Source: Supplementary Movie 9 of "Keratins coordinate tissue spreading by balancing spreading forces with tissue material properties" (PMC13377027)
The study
The authors work on live zebrafish embryos during epiboly, when the enveloping cell layer (EVL), a thin surface epithelium, spreads over the yolk cell. They test what keratin filaments do in this tissue and how they relate to mechanical force.

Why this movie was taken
A glass micropipette (60 µm inner diameter in the methods) is placed on the EVL and suction is applied to load the tissue locally. In the methods' viscosity protocol, suction is later released; when pressure is applied or released in this movie is not stated. Left panel: greyscale transmitted-light view, with the pipette coming from above and the embryo below. Right panel: the same field, Keratin18-GFP (green), a GFP-tagged keratin 18 from the krt18:Krt18GFP transgene. No drug or knockdown is indicated; embryo age is not stated for this movie (such experiments were done at about 5 and 7 hpf). The clock runs from 00:00 to 05:46 (min:s), about 1 s per frame. Scale bar length not stated.

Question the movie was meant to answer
What happens to the tissue's shape and to the keratin signal, where and when, during the aspiration experiment?

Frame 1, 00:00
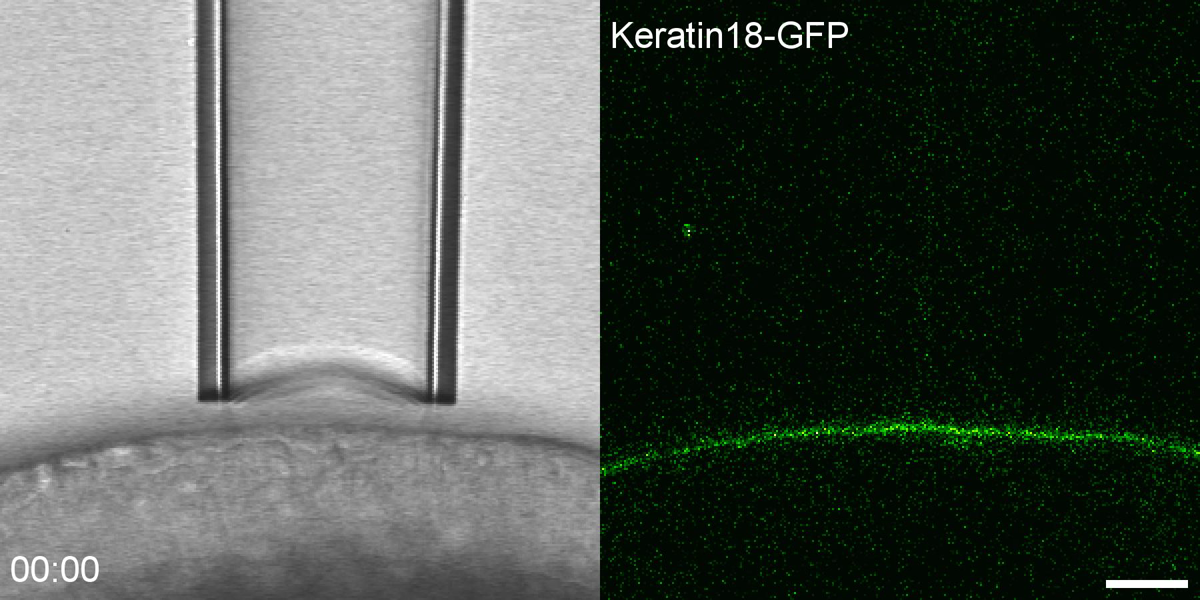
The EVL is a one-cell-thick, flat epithelium that covers the deep cells of the blastoderm. During epiboly it is pulled over the yolk cell, largely by the contractile actomyosin belt in the yolk syncytial layer at its margin, so its cells must stretch without losing cohesion. Keratin 18 is a type I keratin that pairs with type II partners to build filaments. In other epithelia these filaments link through desmosomes into a tissue-wide network that stiffens the sheet at large strain (PMC11525174). Suction will pull a patch of EVL, and the softer tissue under it, into the pipette. How far and how fast the patch moves reports the tissue's elastic and viscous resistance, while Keratin18-GFP shows whether the network stretches, thins or accumulates under load.

At this point the EVL looks little deformed. Its keratin forms a thin, nearly continuous sheet that follows the embryo's natural curvature just below the pipette mouth, with no tongue inside. The signal under the mouth is already about twice that farther out on the flanks, probably because the imaging plane cuts the curved sheet more edge-on there, so comparing the two places needs this starting difference in mind. The transmitted-light view does show a shallow dome in the mouth, but the keratin layer does not follow it, so it is probably out-of-focus surface or refraction. Slight initial loading cannot be excluded. The weak, noisy signal is the baseline for later change.

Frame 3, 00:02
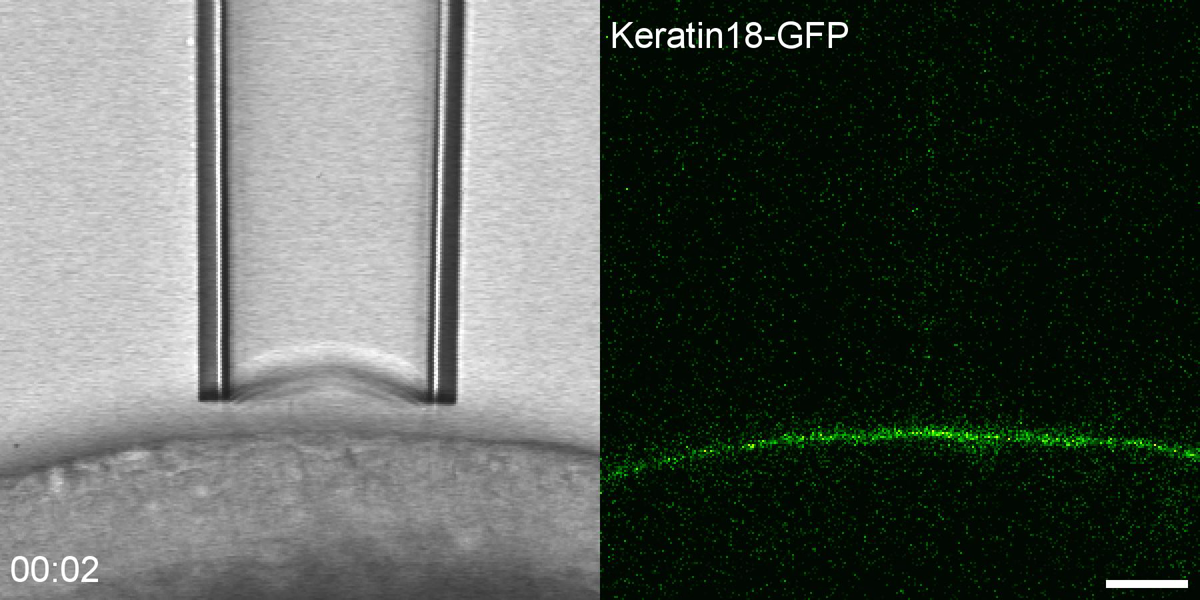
The EVL still shows no response to suction: the embryo shifts by a few micrometres as a unit, sideways and slightly away from the pipette. Granular landmarks beneath the surface keep their spacing as they move, and the keratin layer travels with them, keeping its smooth curve. Local aspiration should instead draw the patch under the mouth toward the pipette and bend the layer there. The shift is probably drift or gentle rolling of a loosely held embryo, perhaps nudged by fluid flow; the frames cannot say whether pressure has begun to change.

The dome in the mouth stays with the pipette while the embryo moves, which strengthens the earlier reading that it is an optical effect or the out-of-focus rim of the opening, not aspirated tissue. Keratin18-GFP remains thin and continuous, with no change beyond the noise, so this is still an essentially undeformed baseline.

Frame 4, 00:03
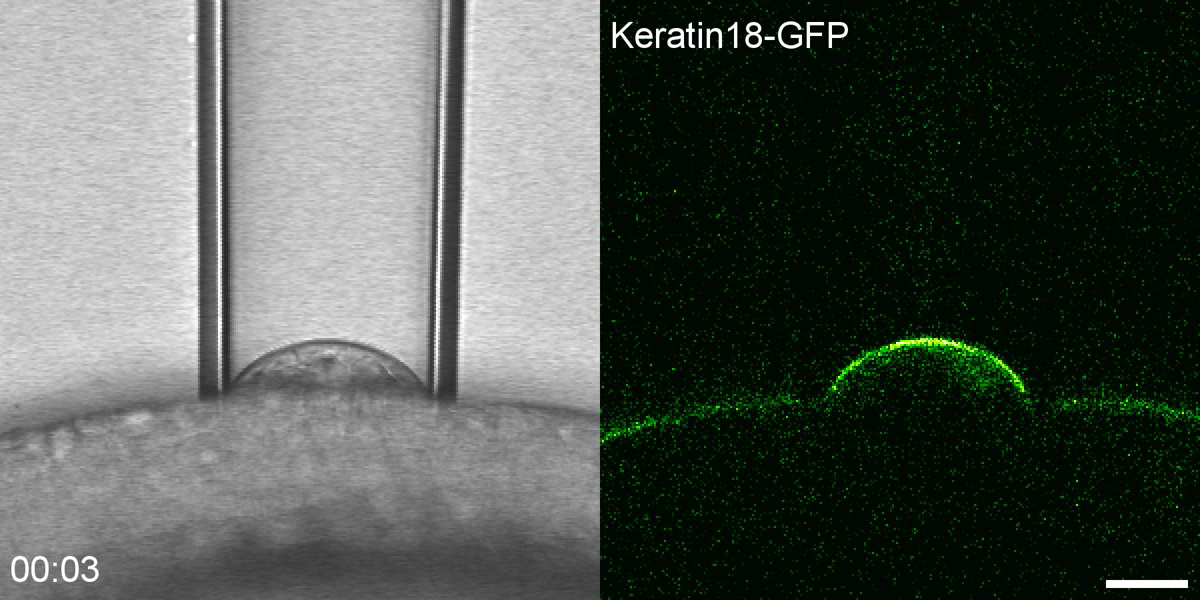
Suction has now clearly loaded the EVL. Within about a second the embryo is drawn up against the pipette rim, and the patch under the mouth bulges inside as a smooth cap roughly 15-20 µm high, judged from the 60 µm bore. Unlike the earlier dome-like shadow, this cap has a sharp outline lined by keratin, with granular material beneath, probably deep cells carried along with the epithelium. So fast a rise is mainly elastic deformation plus whole-embryo movement; any slower viscous creep has yet to show.

Keratin18-GFP follows the cap as an unbroken arc, brightest at its crown, so the sheet bends and probably stretches without visible rupture. New synthesis cannot explain brightening in a second, and extensive filament assembly is unlikely; a sharper edge-on view or better focus is more plausible, which may also account for the dimmer flanks. The dark gaps at the rim coincide with the glass walls, so they probably do not mark torn keratin.

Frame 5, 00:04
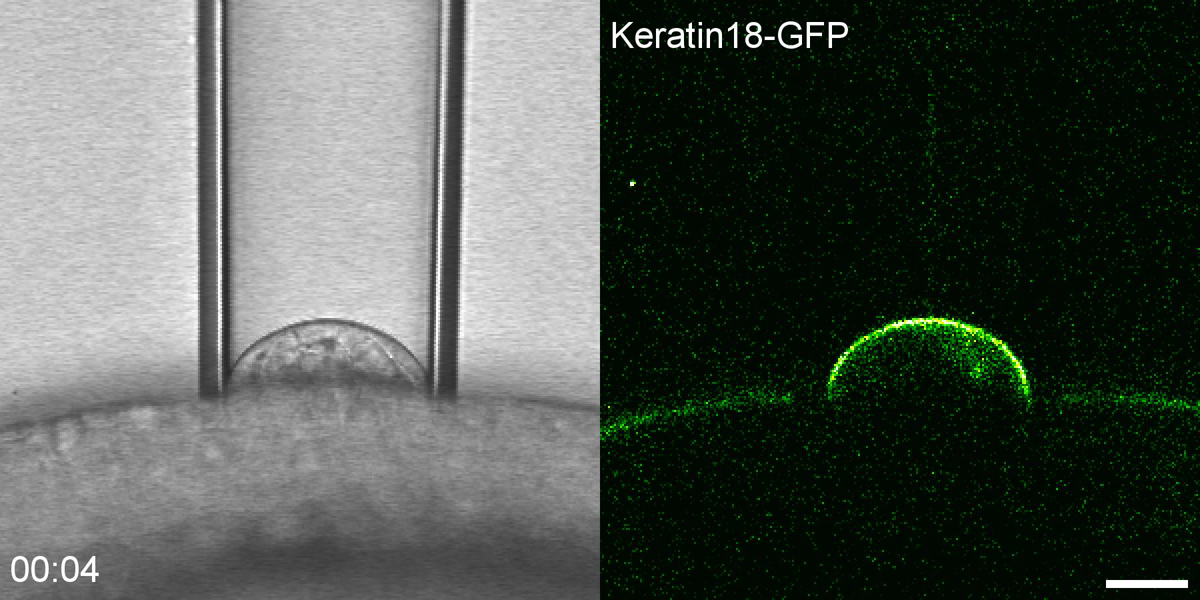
The EVL keeps yielding to suction. The cap rises another 6 µm or so within a second, to about 22 µm, and its sides steepen toward a hemisphere while its base stays confined by the rim. The keratin-lined contour lengthens by roughly 10-15%, so the patch must be stretching, drawing in neighbouring EVL from outside the rim, or both; without trackable cell borders these cannot be separated. The rise is slower than the initial jump, but the embryo outside also lifts slightly, so this is not yet clean viscous creep. More granular, probably deep-cell material fills the cap behind the epithelium.

Keratin18-GFP remains an unbroken arc and now brightens along both flanks as well as the crown, so their earlier dimness was not keratin loss. Stretch alone should dilute keratin, so a more edge-on wall and better focus remain the likeliest causes. The patchy haze inside is probably keratin on the obliquely viewed dome. Keratin outside the pipette stays faint.

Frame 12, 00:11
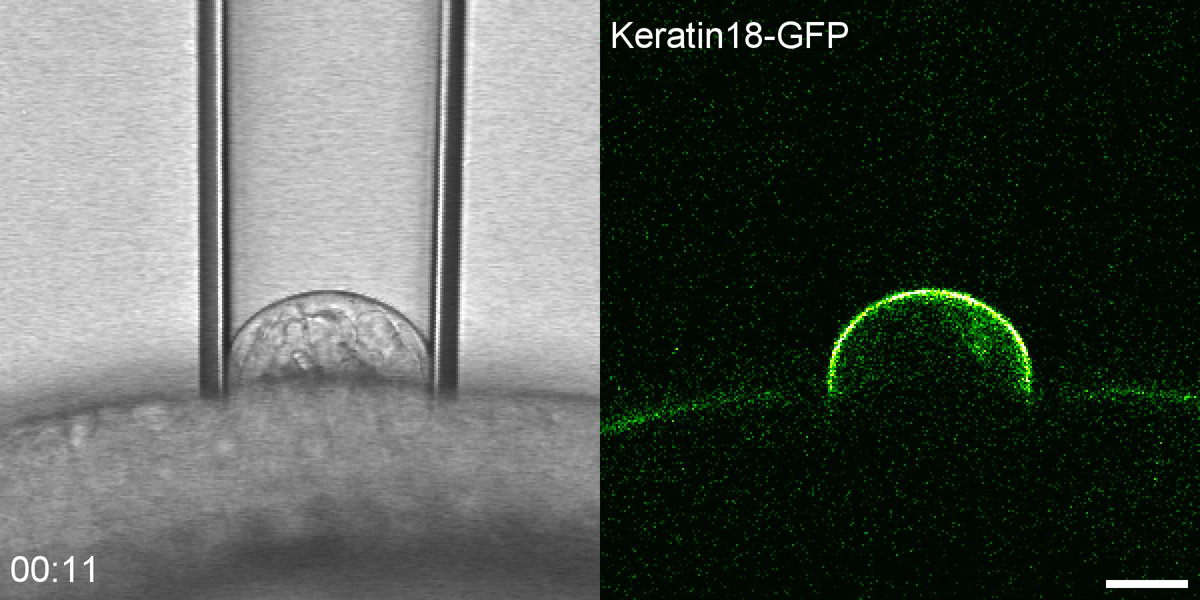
The aspirated EVL has moved from its fast initial jump into a slowing creep. The cap rises from about 22 to 31 µm, roughly a hemisphere on the 60 µm bore, while its advance drops from about 2 to 0.5 µm/s. The embryo outside lifts by at most a couple of micrometres, so most of the rise is real deformation. Such slowing fits viscoelastic tissue, in which elastic elements take up load as cells and junctions yield viscously, though the pressure may also still be changing. More probably deep-cell material has filled the cap.

The keratin-lined contour lengthens by nearly a fifth, yet Keratin18-GFP stays unbroken and brightens somewhat, mostly along the flanks. Dilution by stretch is therefore not apparent; a steeper, more edge-on wall or neighbouring EVL drawn in past the rim could offset it, and early keratin accumulation cannot be excluded. A diffuse keratin patch rises with the dome, probably part of its obliquely viewed surface. Keratin outside the rim stays faint.

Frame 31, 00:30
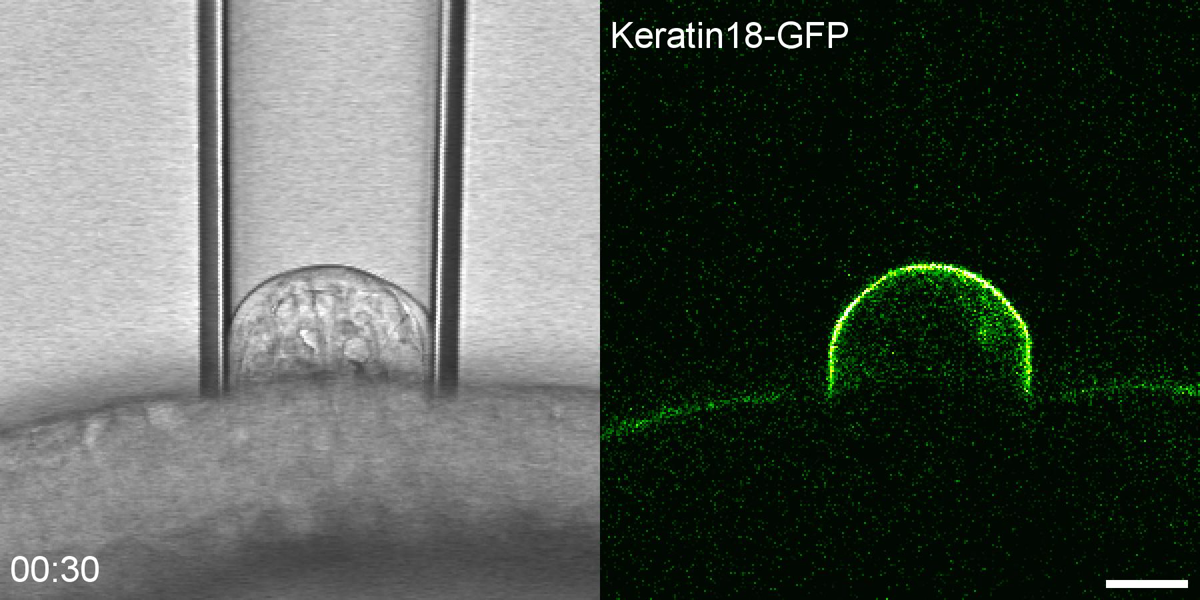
The aspirated EVL is now in slow creep. The cap lengthens by about 8 µm, to roughly 39 µm, while its advance falls from about 0.6 to 0.25 µm/s. The surrounding surface barely rises, so this is local deformation. The patch has passed the hemispherical stage, and its straight sides lie along the glass beneath a rounded crown. Slowing creep suggests viscous yielding against growing elastic resistance, but wall friction or changing pressure could also contribute. Cell-like bodies, probably deep cells, continue to fill the cap, some elongated along the pipette. Granular landmarks on one side of the embryo shift a few micrometres toward the mouth, consistent with inflow or slight rolling.

The keratin-lined contour lengthens by roughly 15%, yet Keratin18-GFP remains unbroken and about as bright. It therefore shows no obvious thinning, but no convincing recruitment either; EVL drawn in from outside could offset dilution. The diffuse keratin patch rises less than the crown, as expected for a spot on the dome's side.

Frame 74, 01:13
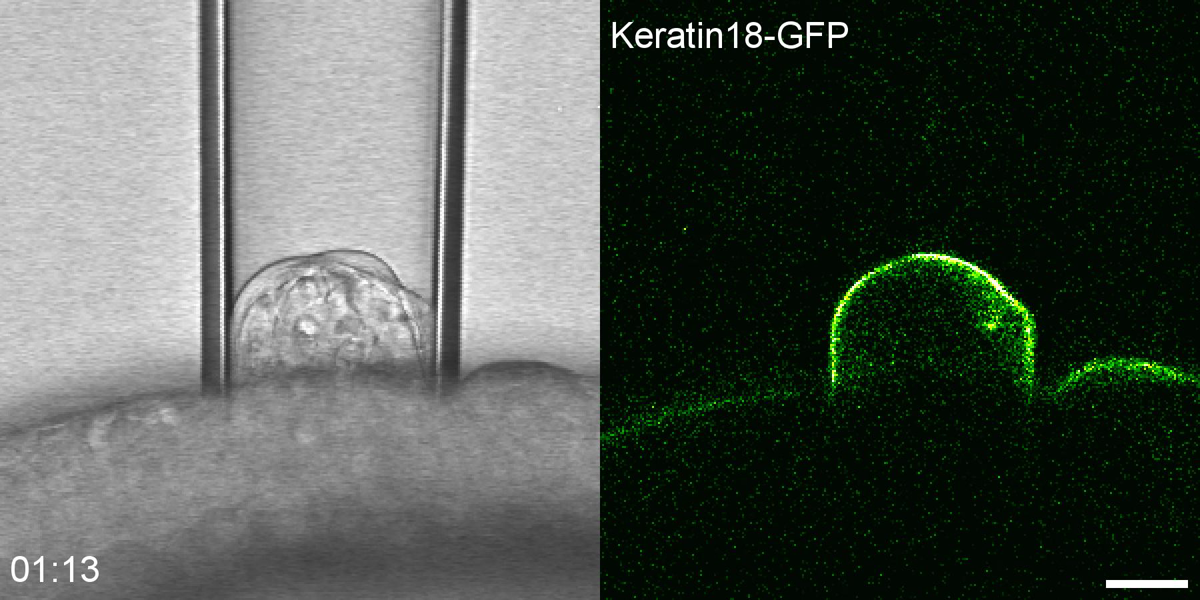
The aspirated EVL has almost stopped advancing but is changing shape. The cap gains about 3-4 µm, to roughly 43 µm, mostly by about 00:50, then its crown holds level. Elastic resistance may now nearly balance suction, though wall friction or a pressure change remain possible. The shoulder on one side flattens, then indents. A clear lobe free of cell bodies appears over that shoulder in transmitted light, while the keratin line runs just beneath the lobe's outline. The lobe is therefore more likely an out-of-plane part of the cap, or a keratin-poor bleb, than fluid collecting under the EVL in this plane.

On the same side, the EVL outside swells about 7 µm beside the rim, while the opposite flank moves by less than 1 µm. This argues against whole-embryo lift and suggests local tissue or fluid displacement, or active contraction nearby.

Keratin18-GFP remains unbroken. From about 00:35 the outside layer brightens as it bulges, reaching about 2.6 times its earlier signal, while the opposite flank stays slightly below its own. The diffuse patch inside condenses into a small bright focus near the indented shoulder. Folding or a more edge-on view could explain both; local keratin bundling or cell contraction is possible but unproven. The crown's keratin line starts to dim, by about a fifth.

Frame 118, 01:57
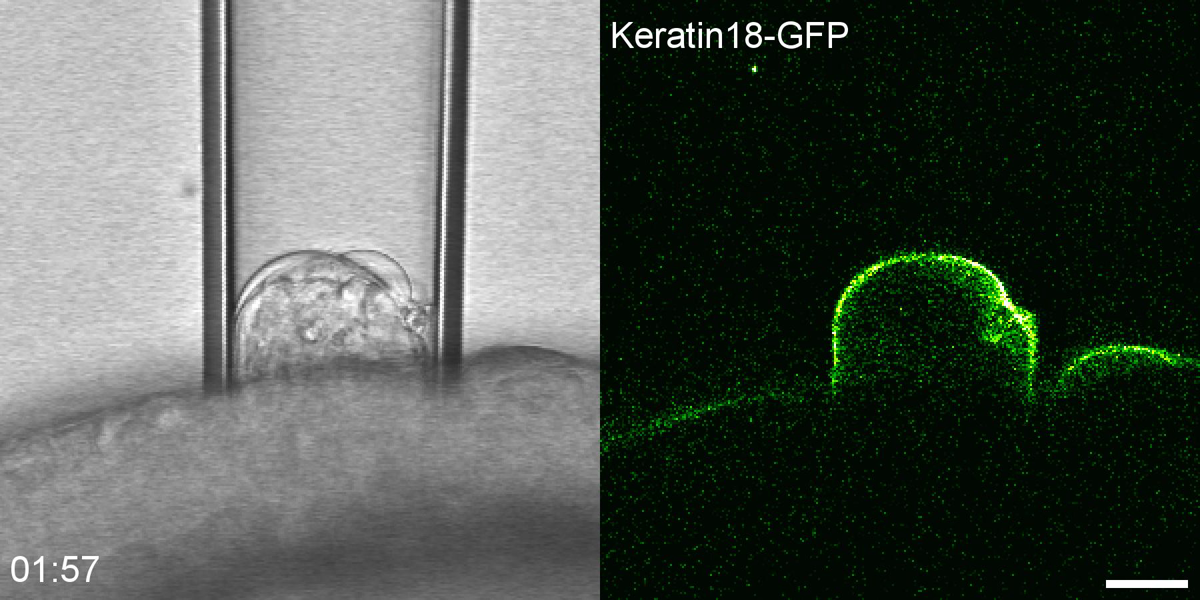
The aspirated EVL has stopped advancing and is now buckling at one shoulder. The crown stays near 43 µm, so suction and tissue resistance look roughly balanced. Meanwhile the shallow indentation sharpens into a crease beside the glass, and the clear lobe above it rounds up, still without keratin along its outer outline. From about 01:30 small, rounded, refractile bodies appear in the crease, and by 01:42 they form a distinct cluster. They could be membrane blebs, crumpled EVL or a distressed cell; the frames cannot tell. The EVL outside on that side swells only about 4 µm more, so that local displacement is slowing too.

Keratin18-GFP shifts away from the crown. The crown's line dims by roughly a quarter and looks more diffuse, while signal builds along the crease, which becomes clearly strongest and joins the inner focus through a hazy patch. The creased half of the cap gains about a sixth in total signal, while the other half loses about a tenth. Overlapping folds and a tilting surface can explain much of this, as could sheet sliding toward the fold or thinning over the crown; local keratin accumulation or contraction is now somewhat more plausible, since the signal builds while the cap barely advances. No clear break appears in the layer.

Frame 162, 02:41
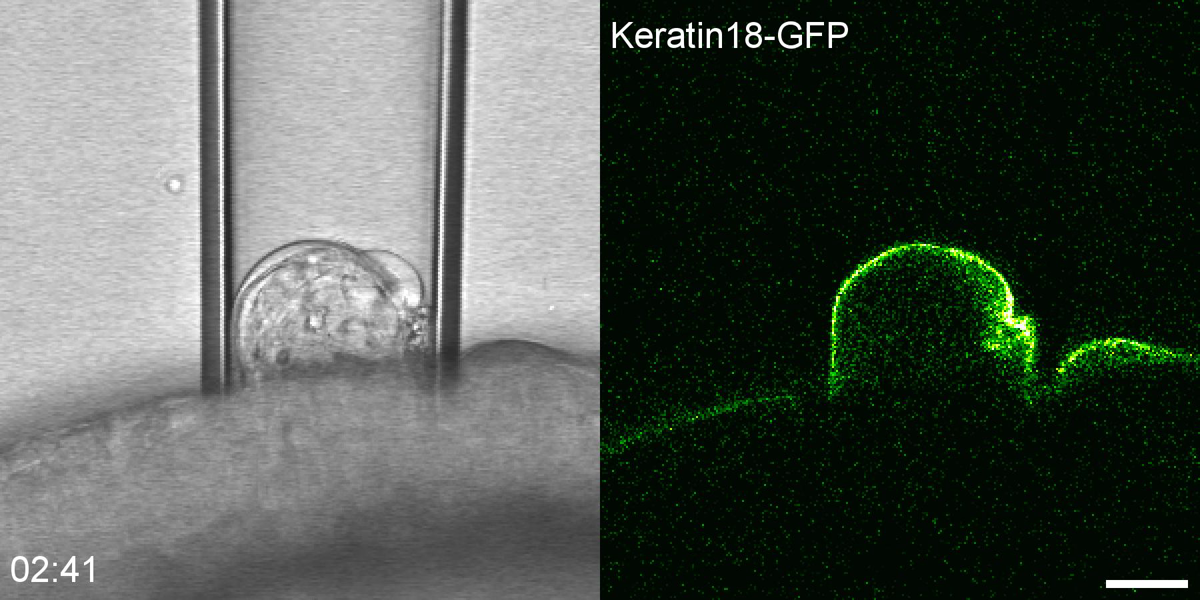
The aspirated EVL resumes a very slow advance: its crown climbs steadily by about 3 µm, to roughly 46 µm, at near 0.07 µm/s. The embryo surface on the opposite flank does not rise with it, so the earlier plateau was a near-stall rather than an end to creep. Viscous yielding, or EVL and deep cells slipping further in past the glass, could produce this, as could a small pressure change.

The creased shoulder lags behind the crown and deepens into a notch, with the refractile cluster still there. Deformation is therefore uneven, as if this side were folded or held against the glass.

Keratin18-GFP concentrates into a compact, intense spot at the notch, while the inner focus blurs into the surrounding haze. This fits tighter folding, though keratin bundling or local contraction remains possible. Along the crown and opposite flank the layer sharpens again, supporting tilt as the cause of its earlier broadening. It remains continuous, and the bulge outside rises only about 2 µm.

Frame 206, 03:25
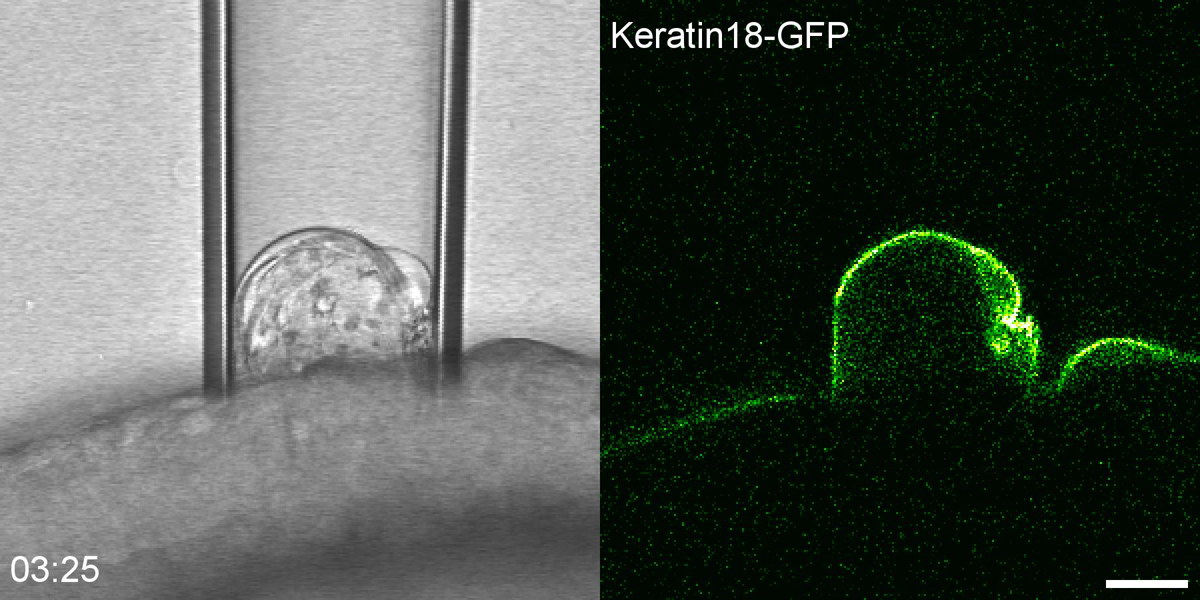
The aspirated EVL continues its slow, steady creep. The crown climbs another 3 µm or so, to roughly 49 µm, at about 0.07-0.08 µm/s with no clear slowing, while the embryo surface outside hardly moves. Such a constant rate fits viscous flow of EVL and deep cells under sustained load better than approach to an elastic limit, although slip along the glass or slowly changing suction could produce it too.

The creased shoulder still does not keep pace with the crown. The tissue above now overhangs it, deepening the notch into a tighter fold, with the refractile cluster remaining against the glass.

Keratin18-GFP is strongest where the layer turns into this fold. The inner focus becomes distinct again, and a hazy keratin band extends from the notch toward the crown, probably obliquely viewed EVL. Layers stacked in the fold can explain this pattern; added keratin bundling remains unproven. The crown and opposite flank stay continuous and about as bright, without evident thinning.

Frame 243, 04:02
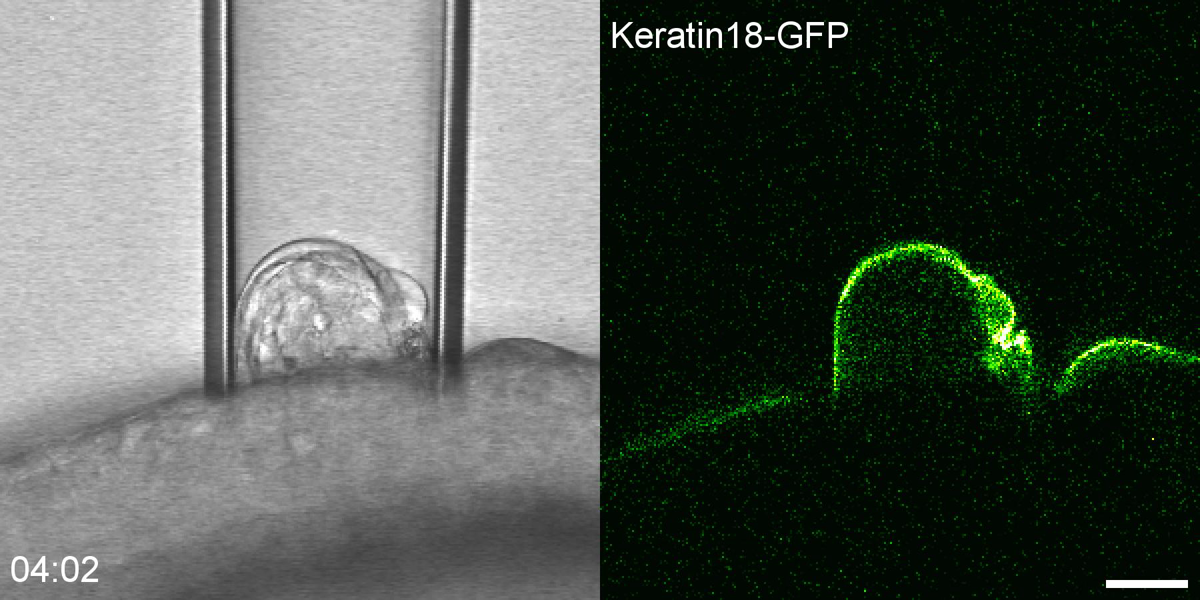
The aspirated EVL abruptly switches from creep to recoil, most likely because suction has been released or reduced. Its crown keeps creeping at about 0.06 µm/s, gaining another 2 µm or so to about 52 µm, right up to 04:00. In the next two seconds it drops about 6.5 µm, at 3-3.5 µm/s. The bulge outside stays level and the opposite flank sinks only 1-2 µm, so the cap itself is shortening. Recoil this fast, some fortyfold quicker than the preceding creep, and starting within one frame, suggests elastic energy stored in the EVL and deep cells. The tissue is still well inside the pipette, as expected if viscous flow has made part of the deformation slow to reverse, though wall friction could also hold it.

The EVL slackens unevenly: its shoulder draws inward off the glass and a new dent separates it from the crown, probably buckling of a sheet with excess area. Keratin18-GFP remains continuous and strongest in the old fold, which descends about 4 µm with the cap, while the inner focus merges into haze. The crown line looks somewhat broader, but motion or wrinkling could cause that; keratin shows no immediate loss on unloading.

